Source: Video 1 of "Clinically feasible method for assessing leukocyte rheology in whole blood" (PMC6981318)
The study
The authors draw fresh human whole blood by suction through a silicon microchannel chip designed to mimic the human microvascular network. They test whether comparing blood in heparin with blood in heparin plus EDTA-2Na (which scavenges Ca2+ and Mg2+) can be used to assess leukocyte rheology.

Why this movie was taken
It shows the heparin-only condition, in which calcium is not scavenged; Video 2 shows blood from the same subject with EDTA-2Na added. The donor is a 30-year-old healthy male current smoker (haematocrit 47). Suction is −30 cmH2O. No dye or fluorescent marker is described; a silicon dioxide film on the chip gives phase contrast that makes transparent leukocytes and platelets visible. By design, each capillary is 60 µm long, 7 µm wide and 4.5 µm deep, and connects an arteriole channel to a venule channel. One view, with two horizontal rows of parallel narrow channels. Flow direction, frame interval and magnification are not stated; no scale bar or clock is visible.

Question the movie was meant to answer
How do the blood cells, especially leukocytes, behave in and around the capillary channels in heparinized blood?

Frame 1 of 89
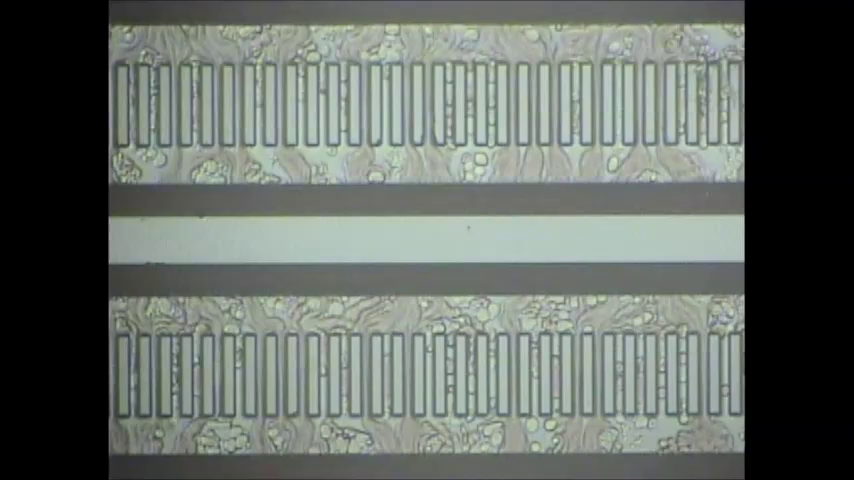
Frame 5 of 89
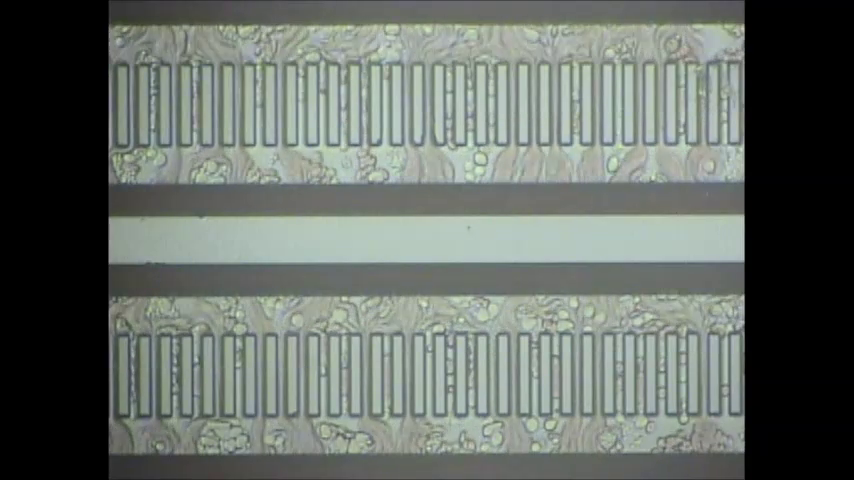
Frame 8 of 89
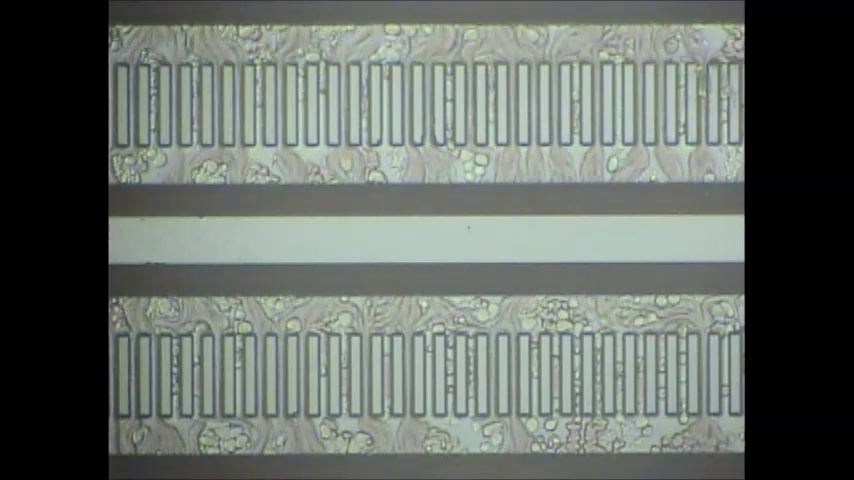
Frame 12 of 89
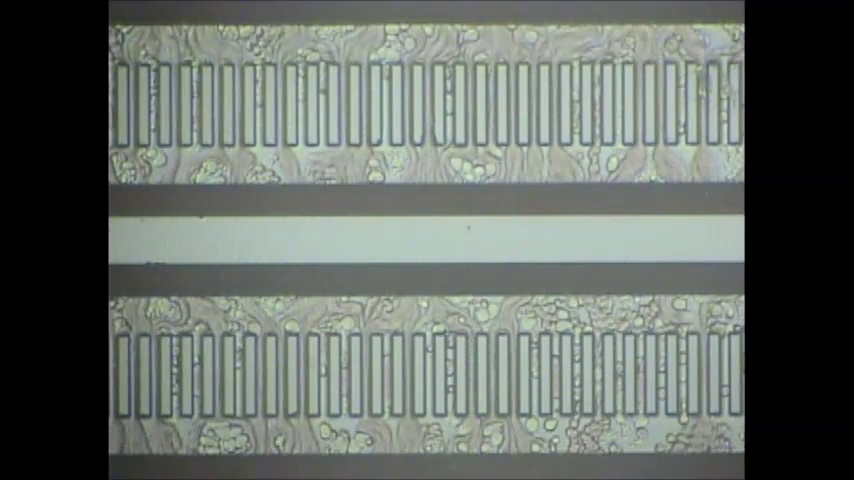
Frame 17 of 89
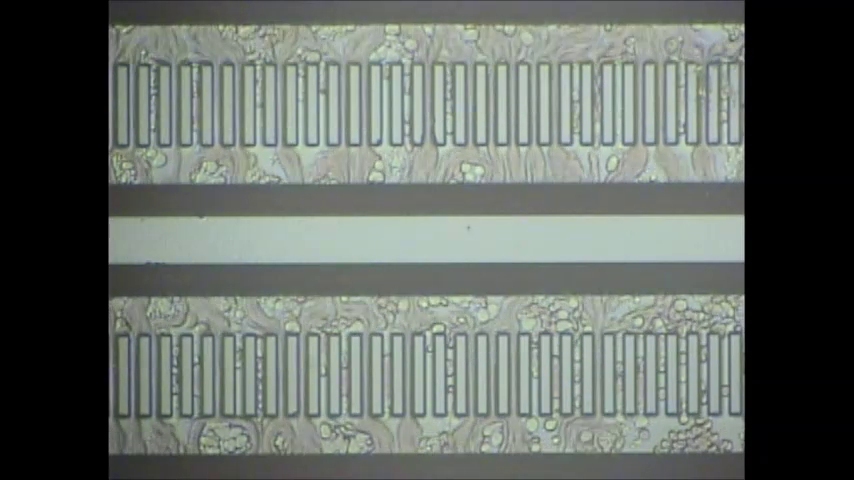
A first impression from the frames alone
Plugging splits into a fixed set and a turning-over set, with no visible build-up from one to the other. Seen: by my earlier counts, 25 capillaries kept nearly the same static contents throughout. The stalled total stayed at 26-34 without a trend, and plugs that formed and cleared lasted 5-43 frames. Inference: if fixed plugs were only the slow tail of ordinary leukocyte transit, the stalled number should creep up, or some fixed plugs should yield. A flat total with a stable fixed set suggests that fixed plugs formed earlier by another process, such as adhesion, activation or platelet material, while the mobile population reached a balance of arrival and release. My count for the companion EDTA movie (2 of 56 fixed, similar transient durations) points to cations mattering for the fixed set. That is one donor and one clip per condition. Plugs still present at the end are censored, so a long tail is not excluded.

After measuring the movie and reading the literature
Some tiny channels stay blocked while others clear
In one donor's heparin-treated blood, 25 of 58 microchannels stayed blocked by cells for the whole clip while white cells slid through the other 33, but the clip cannot show that the lasting blocks formed by a separate process.

What could not be tested comes first. There is one heparin movie and one EDTA movie, from one donor, with no clock, no footage of first blood entry and no cell labels. How and when the blocks formed is therefore not seen.

The count is right. In heparin, 25 of 58 full capillaries hold nearly still cells for 89 frames while 33 carry flow. Neighbours flow, so the image is not frozen. The total blocked or occupied stays at 26-34 without a significant trend.

Two words need changing. The 'plugs that form and clear' are mostly cells in transit: 33 of 35 episodes contain no still step, and a pale cell can be followed sliding down the channel with red cells behind it. And 'fixed' is not absolute: in 5 of 25 parts of the contents creep a few pixels.

The control agrees in direction: with EDTA 1 of 58 lumens is static, and one other creeps at an intermediate 0.6 px per frame. Heparin transits were somewhat longer (median 15 versus 9.5 frames, p=0.06), which counts against the idea that EDTA touches only the blocked set. The paper's 79 healthy subjects show fewer adhesive leukocytes and shorter passage with EDTA, but it did not count blocked channels.

The inference from 'flat total' to 'another process' fails. The Methods say fields were filmed after 0.08-0.10 mL of a 0.1 mL sample had passed, so blocks had most of a run of about a minute to accumulate. Each capillary meets at most about 109 leukocytes per run, so one sticking in about 200 passages suffices. The clip holds about 35 passages: expected new blocks 0.2, or 1.8 if only a tenth of leukocytes arrived. Seeing none fits steady build-up in most of this range, but does not prove it. That no block cleared is equally weak.

A simple lognormal fitted to the transits cannot produce the 25, which favours either a second state or a heavy tail; the creepers in both movies blur the line, and 23 completed episodes cannot decide. A clump on the inlet explains at least one channel.

Best account, inferred: leukocytes lodge cumulatively and EDTA reduces it. The paper says so in words, and occluded-channel rate is a standard readout of the method. What remains new is only the per-channel tally. Filming from first blood entry at a known frame rate would settle the rest. In mouse brain, brief stalls and a repeatedly stalling subset are already known.

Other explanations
1. Two distinct processes (lodged by adhesion/activation/platelets versus passive transit). For: 25/25 still at frame scale while 33/35 transits never are; a lognormal fitted to the transits gives P(>89 frames)=0.003 and P(>500)=1e-7; EDTA removes nearly all static lumens. Against: 5 of 25 creep, and the EDTA creeper lies between the classes; the flat count has no power. 0.45.
2. One broad heavy-tailed dwell distribution. For: the creepers and late, length-biased sampling. Against: the lognormal fit rejects a thin tail; a power law was not testable with 23 completed episodes. 0.35.
3. Clump over the inlet stops flow and traps contents. For: clear at top x=385 and plausible elsewhere. Not counted over the 25, so only a contributor. 0.5, overlapping.
4. Chip defects, reused clogged channels or frozen frames. Frozen frames are excluded by flow next door; cells are visible in the lumens. 0.05.
Rivals 1 and 2 are sub-readings of cumulative lodging, not alternatives to it.

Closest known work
Nearest: PMC6981318 (opened): same movies; reports clumping and its reduction by EDTA. Left as new: only per-channel numbers (25/58 vs 1/58; 35 transits of which 33 never stop). PMC13433060 (opened at passages): review of the same method; occluded-channel rate and adherent white cells are standard readouts, and split times rise as flow progresses after exercise, attributed to clogging. No dwell-time classes in the passages read. PMC10495839 (opened at passages): mouse brain capillaries, mostly stalls under 8 s plus a subset stalling repeatedly; in vivo, recurring rather than continuous. PMC6592940 (opened at passages): soft microgels clog parallel channels permanently or pass; no cells. PMC9262925 (not opened, search abstract): power-law clog durations in active particles.

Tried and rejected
Trend in occupancy: none (p=0.21). Clustering of blocked channels: same-state neighbours 11 vs 14.9 expected (top), 13 vs 13.6 (bottom), none. Low-activity search for brief stalls discarded because blurred fast red cells also score low; replaced by the profile-correlation test, with the 25 blocked lumens as positive control. Automatic band tracker under-read visible creep, so kymographs and window matching were used. Window matching on the EDTA movie crashed in a check and was completed; its last-frame match for x=340 is unreliable (cells had left the window) and the x=363 top window gave one spurious 30 px match. Frame rate not recoverable: only PNGs. Lumen x labels differ by 1 px between calls.

